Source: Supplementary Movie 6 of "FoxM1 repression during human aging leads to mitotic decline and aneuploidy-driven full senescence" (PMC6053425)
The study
The authors film cell division in primary human dermal fibroblasts from donors of different ages, cultured at low passage, and test what changing the activity of FoxM1, a transcription factor that drives G2/M genes, does to mitosis.

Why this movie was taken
It shows a fibroblast from an 87-year-old male donor (label HDF 87y) transduced with lentivirus to express FoxM1-dNdK, a truncated, constitutively active FoxM1. It is paired with a movie of an 87-year-old donor cell without FoxM1-dNdK. Single panel. H2B-GFP (green) marks chromatin; α-tubulin-mCherry (red) marks microtubules. Spinning-disk confocal, 60x objective; each frame is a maximum-intensity projection of z-planes covering the whole cell, one every 90 s. The printed clock is min:sec, from 90 s before time zero (printed 00:0-90) to 73:30; the event set as zero is not stated. The file has a few repeated frames. No scale bar is visible in the frames shown.

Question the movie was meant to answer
How does an elderly-donor fibroblast expressing active FoxM1 go through mitosis, in timing, chromosome behaviour and spindle behaviour?

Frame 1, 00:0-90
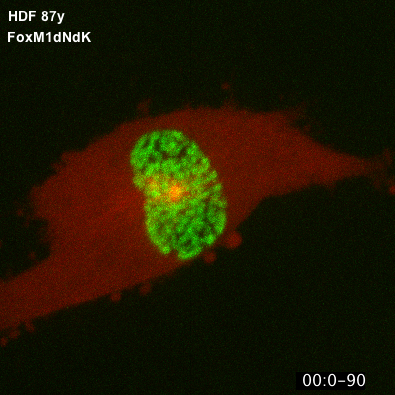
This dermal fibroblast is in late prophase, preparing to divide its chromosomes. H2B-GFP shows chromatin already condensed into separate threads, yet still confined within a smooth, indented nuclear outline. The nuclear envelope is still sealed: the two nuclear lobes on either side of the indentation exclude α-tubulin-mCherry, holding less than half the cytoplasmic signal even in projection. Much of the tubulin is diffuse, suggesting that interphase microtubules are being dismantled, but some fibres still fan out over the nucleus and cytoplasm from a bright focus in the groove between the lobes and a fainter one beside it. These are probably the two centrosomes, still close together. The cell remains spread with tapered ends, and small blebs along its margin may mark early retraction before rounding.

Normally, envelope breakdown lets microtubules capture kinetochores, the centrosomes form a bipolar spindle, and the spindle checkpoint delays anaphase until every chromosome is attached. Cyclin B1, Plk1, CENP-F and many other parts of this machinery are known FoxM1 targets. FoxM1 and its mitotic genes decline in old-donor fibroblasts (PMC6413205); the dNdK truncation removes the autoinhibitory N-terminus and the degradation-promoting KEN box, keeping it active. The test is whether this old-donor cell now separates its poles, aligns its chromosomes and divides promptly and accurately. One cell can illustrate the answer, but only comparison can attribute it to FoxM1.

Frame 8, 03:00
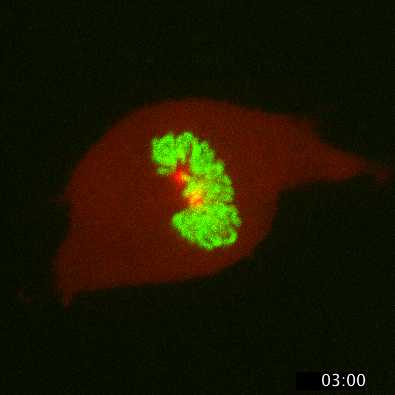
The fibroblast has entered prometaphase: its nuclear envelope broke down by time zero, which the movie labels NEB. In that frame α-tubulin-mCherry has already flooded the two nuclear lobes that excluded it 90 s before, rising from less than half to almost the cytoplasmic level, so breakdown falls within that interval. Cdk1-cyclin B normally drives this by phosphorylating lamins and nuclear pores. The H2B-GFP chromosomes first lose their smooth outline, their arms splaying outward, then draw together within 3 min into a denser crescent of thicker chromosomes. Early kinetochore capture and dynein-driven poleward pulling probably contribute, along with further condensation.

The two α-tubulin foci sharpen into compact asters in the crescent's concavity, sending rays among the chromosomes, as expected for centrosomes nucleating more microtubules. Their projected spacing has only begun to grow, so this cell starts prometaphase with its poles close together, unless they differ in depth. Eg5 must probably now push them apart. In other human cells, poor separation before breakdown does not stop a bipolar spindle forming but raises attachment errors (PMC7262599), so many early attachments may need correcting.

Meanwhile the cell rounds up: it withdraws one long tail and loses most of its blebs, probably through adhesion loss and cortical tension, while the opposite process persists.

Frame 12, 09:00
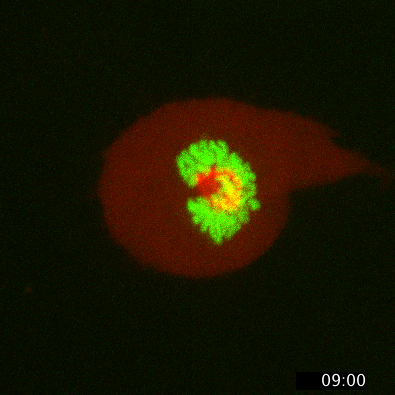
The fibroblast is pushing its poles apart and building a short bipolar spindle inside a ring of chromosomes. The H2B-GFP crescent has curled progressively into a horseshoe with chromosome arms pointing outward, while α-tubulin accumulates in its hollow. This resembles the prometaphase rosette known from other human cells, where kinetochores gather around the early spindle and chromokinesins push the arms away; the same forces probably act here.

Both asters have grown, and their projected spacing has increased steadily, by about 40% since 03:00. One stays at the ring's opening and the other lies against the inner chromatin edge; curved microtubule bundles now arch between them, probably including fibres reaching kinetochores. The array is therefore compact but already two-poled, not monopolar. Eg5 sliding antiparallel microtubules is the likely driver, though some separation in depth could be hidden by the projection. No metaphase plate has formed, so the checkpoint is presumably still active.

The cell body finishes most of its rounding by 07:30 as its last corner retracts, leaving a few tubulin-containing specks and short strands where the withdrawn tail lay, probably retraction fibres. The opposite process remains, narrowing only slightly.

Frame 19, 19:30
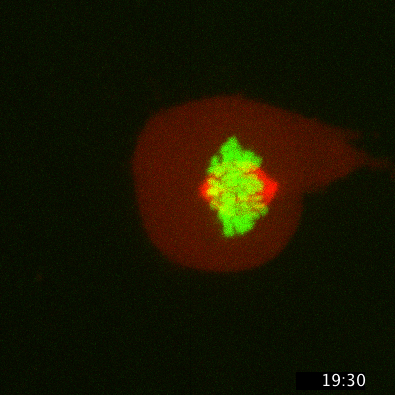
The fibroblast has completed a fusiform bipolar spindle and is starting to congress its chromosomes. Between 09:00 and 13:30 the two α-tubulin asters move apart by a further two thirds to opposite sides of the chromatin, one emerging past the closed side of the former horseshoe; a barrel of microtubules tapering to both poles is plain by 12:00, and pole spacing then changes little. Eg5 probably slides antiparallel microtubules to drive the poles apart, but because this final step is faster than the steady separation before it, a tilted spindle rotating into the imaging plane may contribute.

As the poles separate, the H2B-GFP ring fills in and narrows into a broad band across the spindle axis. Chromosomes still extend almost to both poles, so this is late prometaphase rather than a tight metaphase plate. Kinetochore motors and chromokinesins are probably moving them toward the equator while faulty attachments are corrected. The sister sets stay together 19.5 min after NEB, consistent with an active checkpoint.

The cell margin opposite the remaining process draws inward, but that process persists.

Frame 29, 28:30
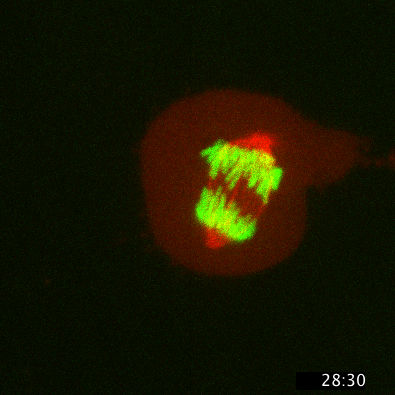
The fibroblast has probably satisfied its checkpoint and is separating its sister chromatids. Before anaphase the spindle lengthens by about a sixth and the H2B-GFP band narrows slightly, reaching its tightest at 25:30. The pole nearer the process is then well clear of the chromatin, but the opposite pole stays close to it, so the plate sits off-centre, or a tilted spindle hides the gap. The movie marks anaphase at 27:00, 27 min after NEB, when chromatin widens and streaks along the spindle. Within 90 s, two sister sets part with arms trailing. APC/C-Cdc20 has presumably destroyed securin and cyclin B1, freeing separase to cut cohesin.

The chromatids close in on their poles (anaphase A) while projected pole spacing also grows (anaphase B), although a change in tilt could add to that growth. α-tubulin fibres now span the gap, probably bundled and slid by PRC1 and kinesins. No chromosome is visibly left at the equator, but this is early and a projection can hide laggards.

The spindle turns by about 65°, mostly after 24:00, away from the persisting process. Cortical dynein probably pulls on astral microtubules too faint to see here. For comparison, the empty-vector cell from the same donor age is marked at anaphase 34:30 after its NEB label; two cells cannot show that the difference is due to FoxM1.

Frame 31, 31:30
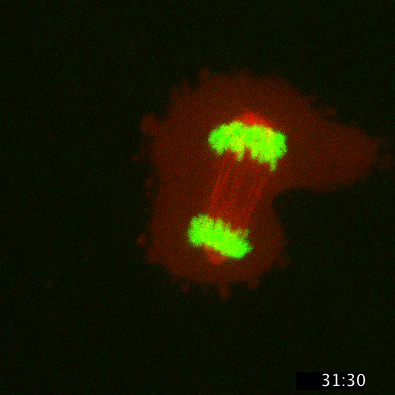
The fibroblast has moved into late anaphase and begun cytokinesis. The H2B-GFP sister sets compact, their trailing arms shorten and the gap between them widens. Until 30:00 they separate faster than the poles, then at nearly the same rate, so anaphase A is giving way to spindle elongation (anaphase B). Polar α-tubulin shrinks as kinetochore fibres shorten, while parallel midzone bundles lengthen. One or two arms still trail from the set nearer the process, but they remain attached to it and no laggard or bridge is visible.

By 31:30 the cortex indents level with the midzone, mainly beneath the process; the far side barely flattens. Centralspindlin and Ect2 probably activate RhoA here, driving actomyosin contraction, although the process's base already formed a notch there. Blebs appear by 30:00 and enlarge, especially around the polar cortex; in other dividing cells, such blebs release pressure from cortical contraction. The daughter forming beside the process seems set to inherit it.

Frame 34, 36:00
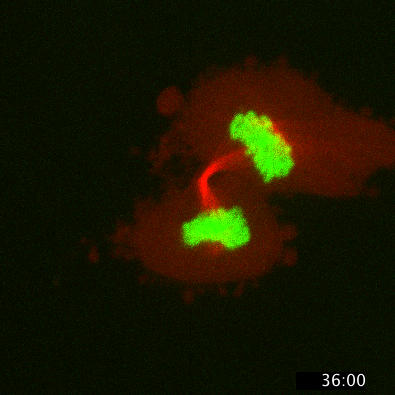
The fibroblast has driven its furrow through most of the cell, and its two daughters now remain joined by a narrow microtubule bridge. Most ingression happens by 34:30: the notch beneath the process deepens first, then the opposite cortex also pinches in. Actomyosin contraction probably gathers the separate midzone fibres into one dense α-tubulin bundle, brightest at the constriction, where a midbody probably forms. The lopsided furrow probably pushes this bundle away from the process, although daughter movement may also bend it.

The sister sets separate a little further until 33:00, then come back about a tenth closer as the bundle bends, and pivot. The set beside the process turns its polar side toward it, and that daughter keeps the process, supporting the earlier prediction. From that pole a fan of microtubules already spreads toward the process, while the sister's pole keeps only a small focus. Its last trailing arm is mostly drawn in, and no H2B-GFP is visible in the bridge, strengthening the case for clean segregation. Chromatin has barely begun to expand, so nuclear rebuilding is only starting. Blebbing continues, notably around the furrow. Abscission is not evident.

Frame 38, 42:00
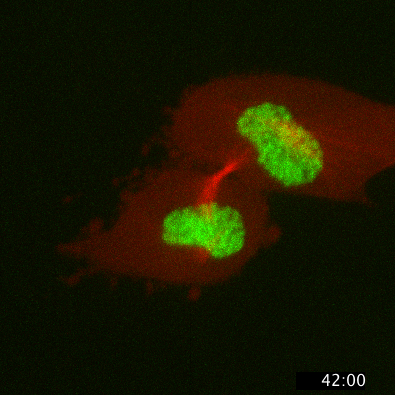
The two daughters are leaving mitosis: they rebuild their nuclei and start to respread while still joined by the microtubule bridge. From 37:30 onward, both H2B-GFP masses swell, dim and become mottled, and their lobed edges smooth out by 40:30. Meanwhile α-tubulin is progressively excluded from the chromatin area, most clearly in the daughter without the process, reversing the flooding seen at NEB. Chromatin is probably decondensing inside re-formed envelopes that import protein, as phosphatases reverse Cdk1 phosphorylation. Each daughter shows one nucleus, with no micronucleus or chromatin bridge visible about 15 min after anaphase onset, so clean segregation looks more likely still.

The interphase microtubule array is already returning. In the process-bearing daughter long fibres run from the polar side of the nucleus across it and into the cytoplasm. Its sister has only a focus in its nuclear dent, probably the centrosome, with a few fibres hugging the nucleus.

The α-tubulin bundle in the bridge straightens, thins and dims without clearly shortening, leaving its narrowest stretch nearer the process-bearing daughter. Midzone microtubules are probably disassembling outside the midbody, but the bridge is still continuous, so abscission is not evident.

Blebbing subsides, especially in the process-bearing daughter, as cortical contractility probably relaxes. Its sister draws out a tapered protrusion tipped with blebs, an early sign of re-adhesion and new polarity.

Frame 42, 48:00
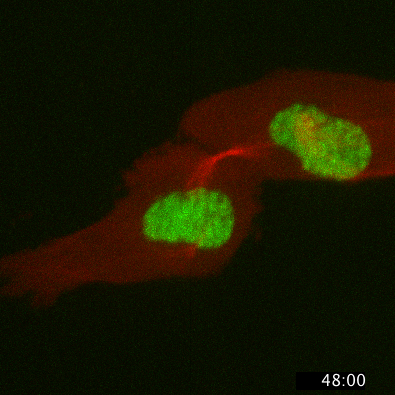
The two daughters are respreading and crawling apart, each taking up the long, polarised shape of an interphase fibroblast while the bridge still joins them. The daughter without the inherited process extends its protrusion steadily; the tapered, blebbed tip becomes a broad tail with a frayed end by 46:30, suggesting that actin-driven protrusion and new adhesions are replacing blebbing. Its sister pulls in its trailing corner and carries its nucleus toward the old process.

Traction from both daughters probably stretches the bridge: nuclear spacing grows by about a third, and the α-tubulin bundle lengthens by about a quarter, bends and splays near the nucleus of the newly spreading daughter. No break is visible, so abscission still is not evident.

Both nuclei keep swelling and smoothing, with H2B-GFP dimming by about 15%, as decondensation and nuclear import probably continue; tubulin exclusion from the newly spreading daughter's nucleus deepens, supporting a sealed envelope. In the process-bearing daughter the microtubule array focuses on one bright spot at the nucleus, probably the centrosome, from which a fan of fibres crosses the nucleus and a further fibre follows the cell edge. Its sister's focus keeps only a few short fibres, so the two daughters rebuild their arrays unequally.

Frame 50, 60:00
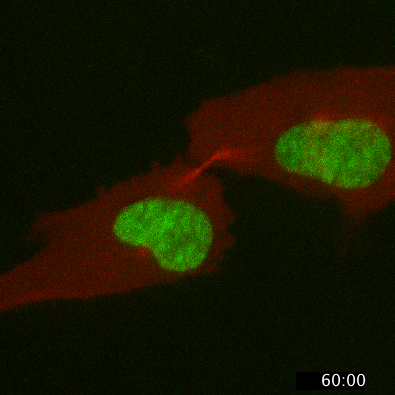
The daughters continue respreading and reorganising into interphase cells, but have not visibly separated. Their nuclei move about another fifth farther apart, and the cytoplasm beside the bridge draws back, leaving a narrow neck. Traction probably pulls the α-tubulin bundle straighter; it also thins as its splayed end withdraws from the nearby nucleus, consistent with microtubule loss outside the midbody. It remains continuous 33 min after anaphase onset, which is unremarkable: in other human cells, ESCRT-III often cuts an hour or more later.

Both nuclei enlarge by about a sixth and smooth; total H2B-GFP per nucleus stays nearly constant as it dims, so chromatin is spreading out rather than losing label. Darker patches may be re-forming nucleoli. The two totals agree within a few per cent, which fits equal segregation but is too coarse to exclude one misplaced chromosome. Neither daughter shows a micronucleus.

The newly spreading daughter's nucleus becomes bean-shaped around a tubulin focus, probably its centrosome. In its sister, the centrosomal focus comes to lie at the nuclear edge, and although the cell-edge fibre fades, a fan of microtubules from the focus still crosses the nucleus, so its interphase array persists. Ruffled, spiky margins replace most blebs, and this daughter sends out a side protrusion after 55:30, probably actin-driven.

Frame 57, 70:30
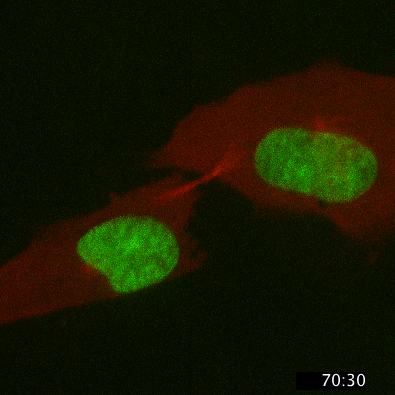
The daughters keep polarising and migrating, but remain connected 43.5 min after anaphase onset. The newly spreading daughter now contributes most of the separation: its nucleus travels steadily away while its margin facing the sister retracts into ragged spikes. Its probable centrosome stays in the shallowing nuclear dent, on the side facing the extending tail. The process-bearing daughter's nucleus instead drifts back toward the bridge, sliding past the tubulin focus at its edge, from which fibres still fan over the nucleus. Nuclear spacing therefore grows only about a tenth.

Between 64:30 and 67:30 this daughter's blunt margin becomes a pointed protrusion passing alongside the bridge, probably by actin assembly, so it is spreading in more than one direction rather than simply pulling away. The α-tubulin bundle straightens, probably under tension, and remains continuous; abscission is still not evident. In other human cells, tension from daughters pulling apart delays abscission rather than causing it (PMC9730121).

Both nuclei still enlarge, by about a tenth, more slowly than before 60:00, so post-mitotic expansion is slowing but not finished; mottling changes little. Still no micronucleus or chromatin bridge is visible.

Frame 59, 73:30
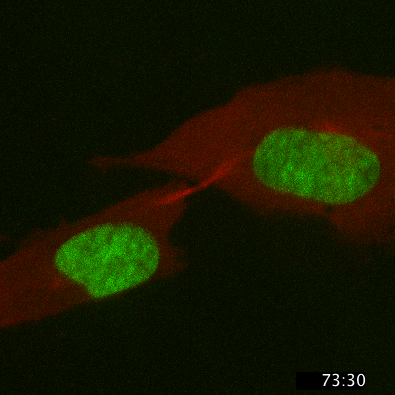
The daughters keep migrating apart, but the recording ends before abscission. The newly spreading daughter moves its nucleus toward its tail with the probable centrosome in front, while its ragged rear retracts. Its sister's nucleus barely moves, and nuclear spacing grows by about a tenth in only 3 min. The α-tubulin bundle hardly lengthens and stays continuous 46.5 min after anaphase onset, so this is mainly cell-body and nuclear movement relative to the bridge, probably driven by actomyosin, rather than bridge stretching.

The process-bearing daughter extends its pointed protrusion by over a third of a nuclear length into a slender, slightly flared tip, probably through actin assembly and new adhesion; it is still exploring the sister's side.

Overall, this FoxM1-dNdK cell went from NEB to anaphase in 27 min, separated two initially close poles into one bipolar spindle, and produced two single nuclei with no visible laggard, chromatin bridge or micronucleus. That fits efficient, accurate mitosis. The paired empty-vector cell took at least 34.5 min between the same labels, but only larger samples can attribute the difference to FoxM1.

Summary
Mitosis requires microtubules to attach every chromosome to two poles before the checkpoint permits sister separation. This old-donor fibroblast condenses its chromosomes inside a sealed nucleus 90 s before nuclear envelope breakdown (NEB, time zero), when α-tubulin floods in. It then rounds up, mostly by 07:30, while keeping one process. Its two asters start close together, move apart steadily from 03:00 inside a curled chromosome ring, and lie on opposite sides of the chromatin by 13:30. Chromosomes congress into a plate that is tightest at 25:30, and anaphase is marked at 27:00: kinetochore fibres shorten, then the spindle elongates. The furrow, probably driven by actomyosin, is visible by 31:30 and gathers the midzone into one narrow bridge by 36:00.

From 37:30 the chromatin decondenses while the nuclei exclude tubulin again, so envelopes have probably re-formed, and nuclei enlarge until the end. The daughters respread and polarise from about 40:30: one keeps the mother's process and quickly rebuilds a fan of microtubules, the other grows a new tail. At 73:30 they remain joined by a continuous microtubule bundle, so abscission lies outside the recording.

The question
This cell progresses from NEB to anaphase in 27 min and forms one bipolar spindle from two visible asters. H2B-GFP shows no visible laggard, chromatin bridge or micronucleus, and the daughters hold nearly equal total H2B-GFP, although projection could hide small defects. Tubulin entry confirms NEB to within 90 s; 19:30 shows congression, 28:30 to 36:00 segregation, and 48:00 to 73:30 two single nuclei. Between the same labels, the paired empty-vector cell (87-year-old donor) takes 34:30 and the neonatal cell 21:00. The 34:30 is probably a minimum, since that recording starts with tubulin already in the nucleus and condensed chromosomes. The order fits a partial rescue of the mitotic delay reported for elderly fibroblasts (PMC7202060). The control also shows no obvious laggard or micronucleus, so this pair compares speed, not accuracy. One cell per condition cannot attribute the difference to FoxM1-dNdK; that needs many cells from several donors.

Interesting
The newly spreading daughter re-enters its mother's footprint: over nine tenths of its new tail lies where the mother's spread body and withdrawn tail had been (compare 00:0-90, 48:00 and 73:30). Faint tubulin-containing specks and short strands remain there during rounding, probably retraction fibres, which guide respreading in other cells (PMC7614879). The overlap is clear, the cause uncertain; membrane and integrin markers, or laser-cutting the fibres, would test it.

The asters are close together at NEB and lie on opposite sides only by 13:30. Poor separation before NEB can promote faulty attachments (PMC7262599), so this clean outcome may reflect effective error correction. However, the neonatal cell also enters NEB with close asters and becomes clearly bipolar at about 13:30, so late separation need not be an ageing defect. Tracking centrosomes in 3D, with partial Eg5 or Aurora B inhibition, would test it.

The furrow deepens first beneath the persisting process, whose base already formed a notch. Existing shape or uneven adhesion may bias contraction. The asymmetry is clear, but the empty-vector cell also furrows mainly from one side, so it is not special to this cell, and the mechanism is a guess; imaging RhoA and myosin in cells on round versus elongated micropatterns would test it.

